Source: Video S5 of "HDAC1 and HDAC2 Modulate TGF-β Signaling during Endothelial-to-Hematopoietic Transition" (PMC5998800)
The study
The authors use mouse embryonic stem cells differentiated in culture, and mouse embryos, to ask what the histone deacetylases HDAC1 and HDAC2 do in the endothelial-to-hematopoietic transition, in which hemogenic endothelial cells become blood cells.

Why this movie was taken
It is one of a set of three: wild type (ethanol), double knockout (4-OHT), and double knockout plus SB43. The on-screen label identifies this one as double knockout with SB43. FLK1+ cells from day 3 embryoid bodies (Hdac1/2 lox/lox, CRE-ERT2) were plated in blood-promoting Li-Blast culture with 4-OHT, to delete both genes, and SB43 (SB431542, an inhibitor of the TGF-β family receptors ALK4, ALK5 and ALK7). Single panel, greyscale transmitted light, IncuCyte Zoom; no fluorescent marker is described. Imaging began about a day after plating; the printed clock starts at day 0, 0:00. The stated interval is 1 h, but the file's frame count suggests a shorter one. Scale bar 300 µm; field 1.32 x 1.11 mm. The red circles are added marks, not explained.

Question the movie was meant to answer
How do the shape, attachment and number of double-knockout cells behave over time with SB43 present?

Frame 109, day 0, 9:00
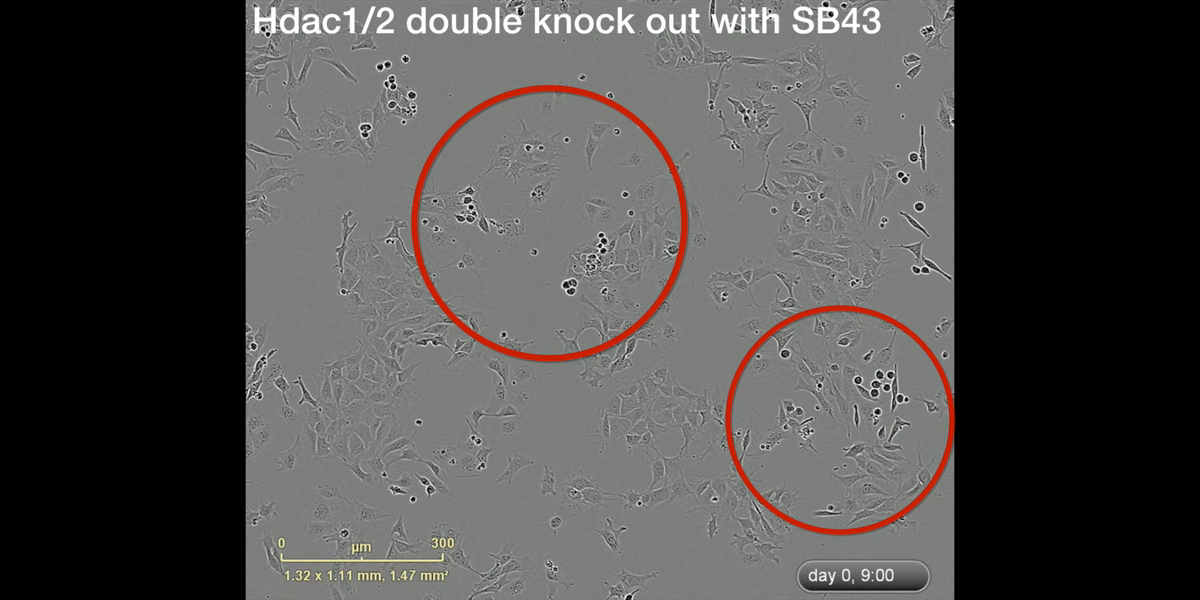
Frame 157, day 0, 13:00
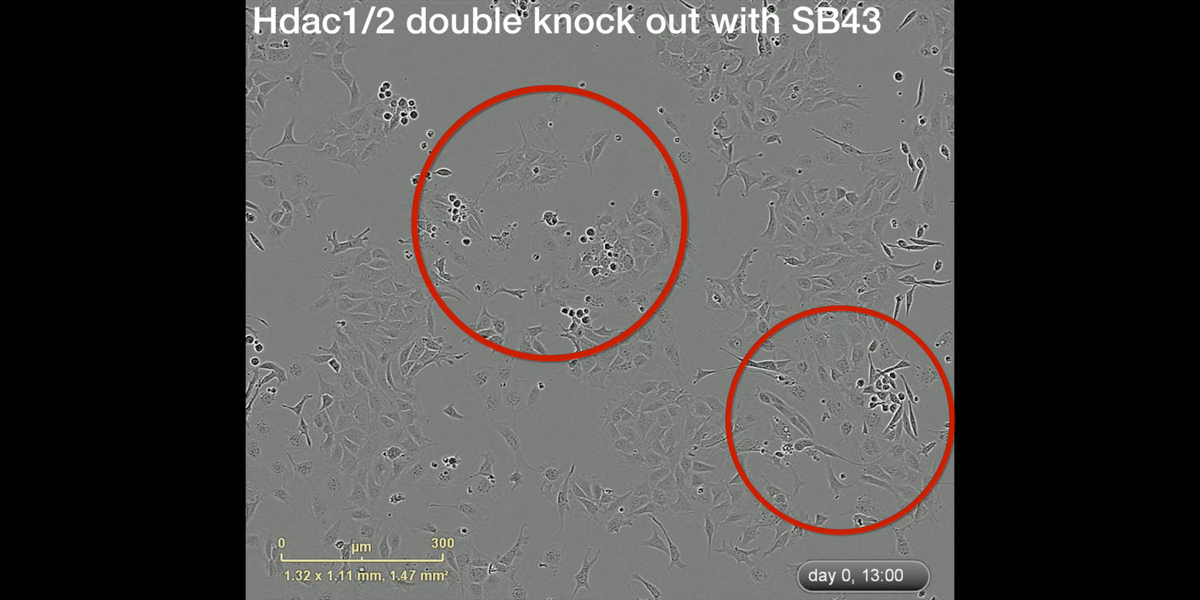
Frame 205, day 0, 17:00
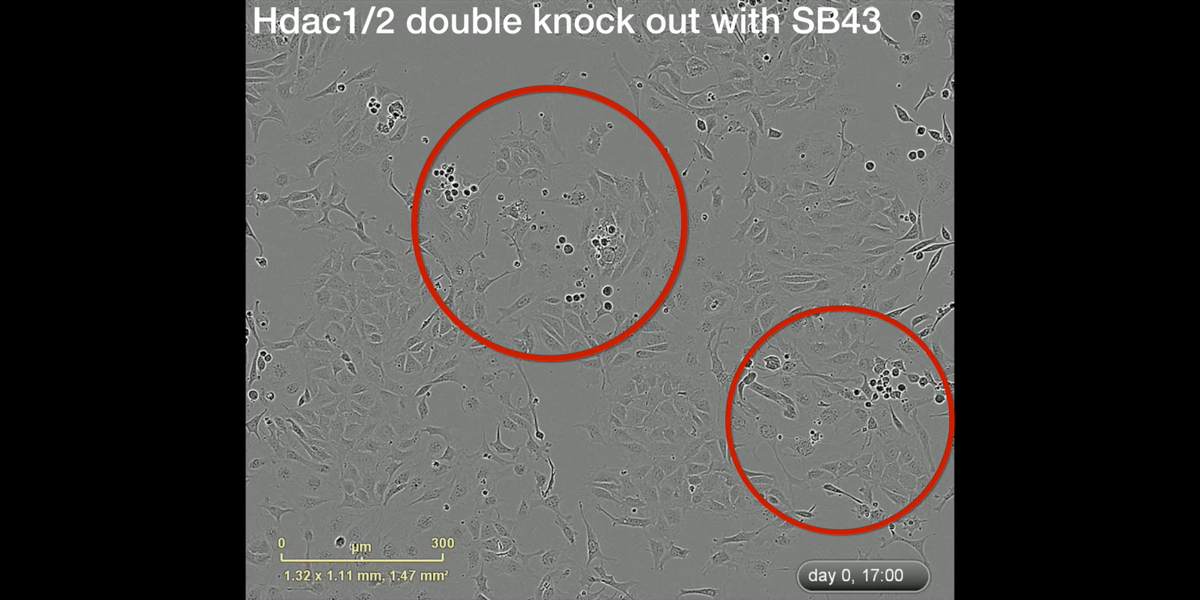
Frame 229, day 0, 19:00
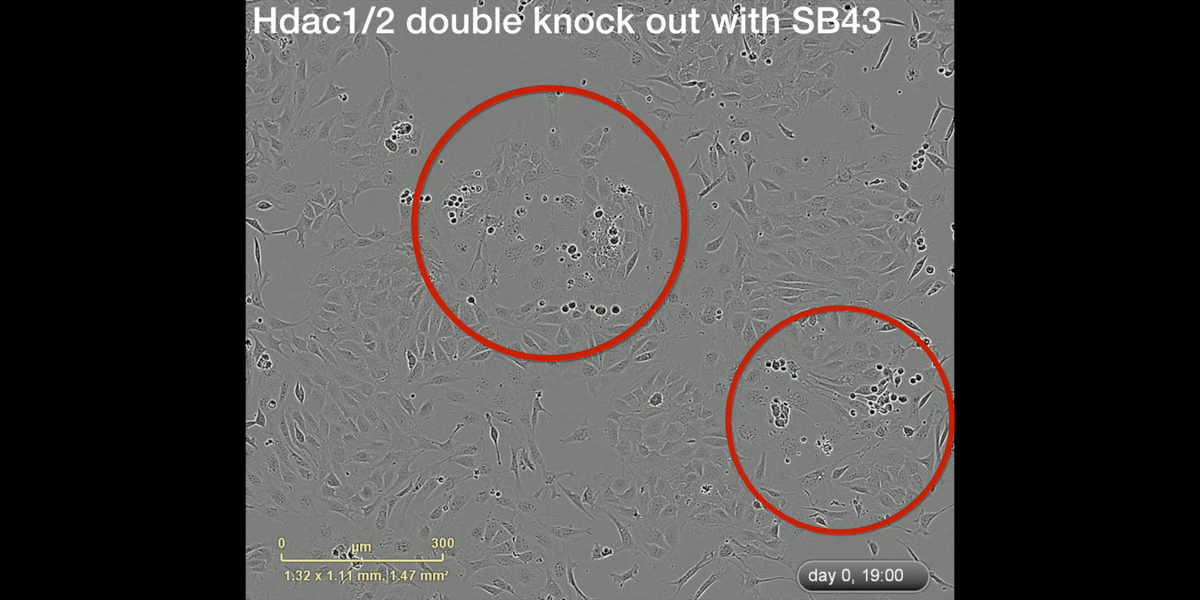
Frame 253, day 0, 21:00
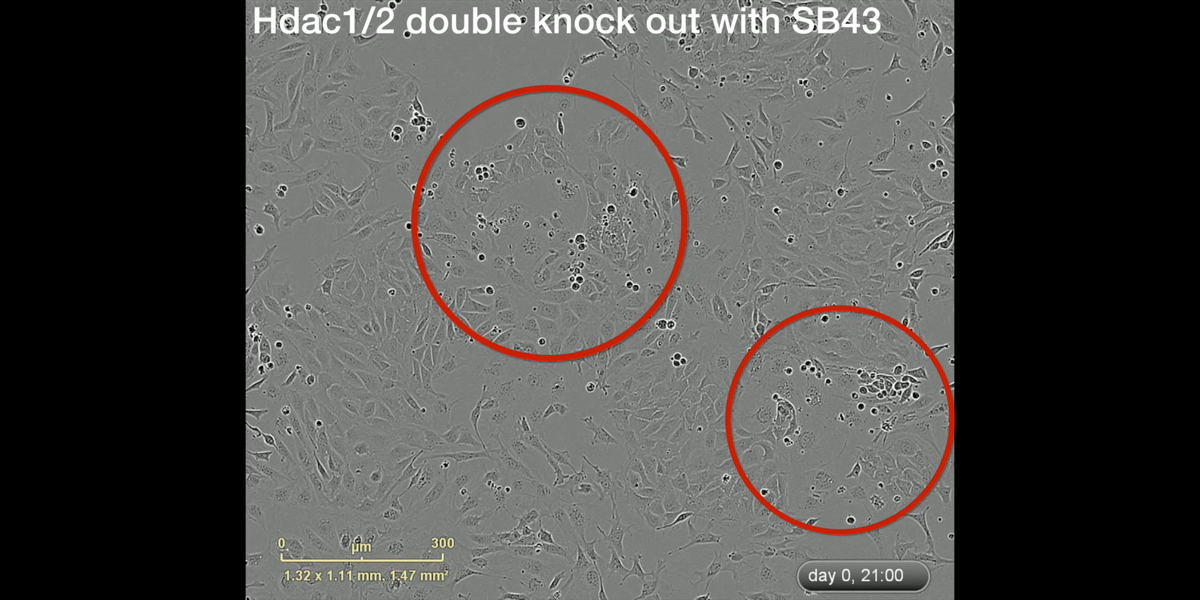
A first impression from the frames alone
Elongated cell bundles seem to compact into smooth lobed bodies, then unpack into several round cells. Seen: at 12:00-13:00 long parallel spindles cross the upper left edge, and two thick elongated cells lie side by side just below. By 14:00-17:00 a compact lobed ball occupies the upper site, and a smooth sausage with rounded compartments the lower one. By 18:00-19:00 the upper body becomes a row of round cells and the lower one a tight clump of round cells. Two neighbours thus pass through a similar order: cord, lobed body with a shared outline, separate round cells. Known: blood progenitors usually leave hemogenic endothelium as single rounding cells, although hematopoietic clusters also form. Inference: cells may compact as a group, round inside a common envelope, or be enclosed by a neighbour (entosis or emperipolesis) and released. A short-lived cord with a lumen holding round cells is another possibility. The hourly gaps mean continuity is assumed, not tracked.

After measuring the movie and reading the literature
Small cell cords bunch up and round off
In a culture where vessel-like cells turn into blood, one cord of a few cells shortened into a tight lobed clump, but it then seemed to spread flat again rather than release blood cells, and similar clumping is seen in normal cultures.

What cannot be tested comes first: this movie has no blood, vessel, membrane or death label, no depth and only hourly images (32 distinct ones). Identity and mechanism are therefore inferred.

Blood cells in this culture arise from adherent hemogenic endothelium that turns spindle-shaped, rounds and detaches. The first reader saw two cords become lobed bodies and then round cells, and thought of a shared envelope.

The first half is seen at 1 of 2 sites. At the lower site, three or four cells with visible borders form a cord (12-14 h), bend, shorten (18 h) and become a tight lobed clump at 19 h. Its length is 124-135 um at 12-13 h, 90 um at 18 h and 56 um at 19 h. Area does not fall steadily: 1846 um2 at 17 h, 2440 at 18 h, 1360 at 19 h. Drift is at most 7 um. The second half is not confirmed there: by 21-23 h the clump appears as a whorled flat patch, larger than the starting cord, with few round cells. At the upper site four or five round cells do end the sequence, but two links are insecure and round cells were already nearby.

I followed 8 hand-picked bodies in four movies. Separate round cells followed in 3 of 8, never with every link secure. One of the 3 is wild type: adherent cells, lobed sausage, tight clump, grape-like cluster, with no caspase signal in the box from f57 to f249, though some later and with round cells present beforehand. A double-knockout patch without SB43 also became a ball. Other wild-type bodies stayed compact or alternated. The behaviour is thus not confined to SB43 or knockout; its frequency was not measured. One caspase-negative wild-type group does not exclude death in the mutant cells here.

The best explanation (about 60%) is ordinary rounding in a small endothelial core, with phase halos merging into an apparent envelope. Reversible contraction of cells that never become blood is the main rival (about 15%). Cell-in-cell enclosure or a lumen is unlikely but untested.

The source paper describes cores from which spindle cells round and bud, and SB43 rescue of budding without expansion; Figure 3E shows such groups, Figure 6 has no stills. A review proposes that RUNX1b organises clusters before blood release. What remains new is small: one trace of collapse with apparent re-spreading.

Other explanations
(1) Group contraction and re-spreading of adherent cells that never become blood: about 15%. For: flat whorled patch at 21-23 h in the lower site; a mmc5 wild-type patch looks compact, looser, then compact again. Against: some round cells beside the clump. Untested without CD41.
(2) Unrelated motile cells meeting and leaving: about 10% for the lower site, perhaps 35% for the upper. For: hourly gaps, round cells already near the upper site. Against: the lower cord persists with gradual bending at 12-18 h.
(3) Death, blebbing or vacuoles: about 8% for the lower site, higher for the 17 h upper granular ball. For: double knockouts die with caspase-3/7 signal in mmc4 and in the paper. Against: one WT counterpart had no signal while compacting, which does not test this movie's mutant cells; the lower site seems to flatten afterwards.
(4) Transient cord with a lumen: about 4%. Against: about 19 um wide, compartments look like cell bodies, no clear void. Not tested, no z.
(5) Entosis, emperipolesis or an enclosing envelope: about 3%. For: shared halo, ring-like profile at 20 h. Against: borders before compaction, lobes with own halos at 19 h. Not tested, no membrane label.
(6) An effect specific to SB43 or knockout: against, since 2 WT movies show compact or lobed bodies and 1 flat patch in double knockout without SB43 becomes a ball at steps 28-31; a difference in rate is untested.

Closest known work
Nearest: PMC5998800 (source, opened): same cells; endothelial cores with spindle cells rounding and budding. Left as new: an hour-by-hour trace of one cord collapsing to a lobed clump and apparently flattening again.
PMC4993433 (opened, passages): RUNX1-null HE cells stay in tight clusters, and RUNX1b is suggested to organise HE clusters needed for release of blood progenitors; no hourly shape sequence in the passages read.
PMC5868988 (opened, passages): mouse ESC EHT cultures, patches of round cells; no group compaction in the passages read.
PMC6916194 (opened, passages): review; nothing on compaction.
PMC11136496 (abstract only): zebrafish, two emergence types with distinct morphodynamics.
PMC2661201 (Lancrin 2009, from memory; could not be opened): untested.
Searches on cell-in-cell events and collective contraction gave no direct match.

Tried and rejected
Automatic texture segmentation merged the site with neighbours, dropped. Hand outlines of the third site are not a time series: the 12-15 h outline covers the group and the 16-20 h outline one ball, so their area fall is not used as evidence. Drift too small to explain the change. Repeated frames carry no sub-hour information. Bodies that went against the claim: mmc3 WT body at x 560, y 120 stays compact to the end without releasing a group of round cells; mmc5 WT body at x 315, y 360 stays one body with dark round spots from about step 9; mmc5 WT patch at x 590, y 200 alternates; the mmc6 patch becomes a ball and the movie ends. That small green spots lay in the mmc3 x 560 box in several frames (up to 21 px) is also noted. Counts per condition were not attempted.

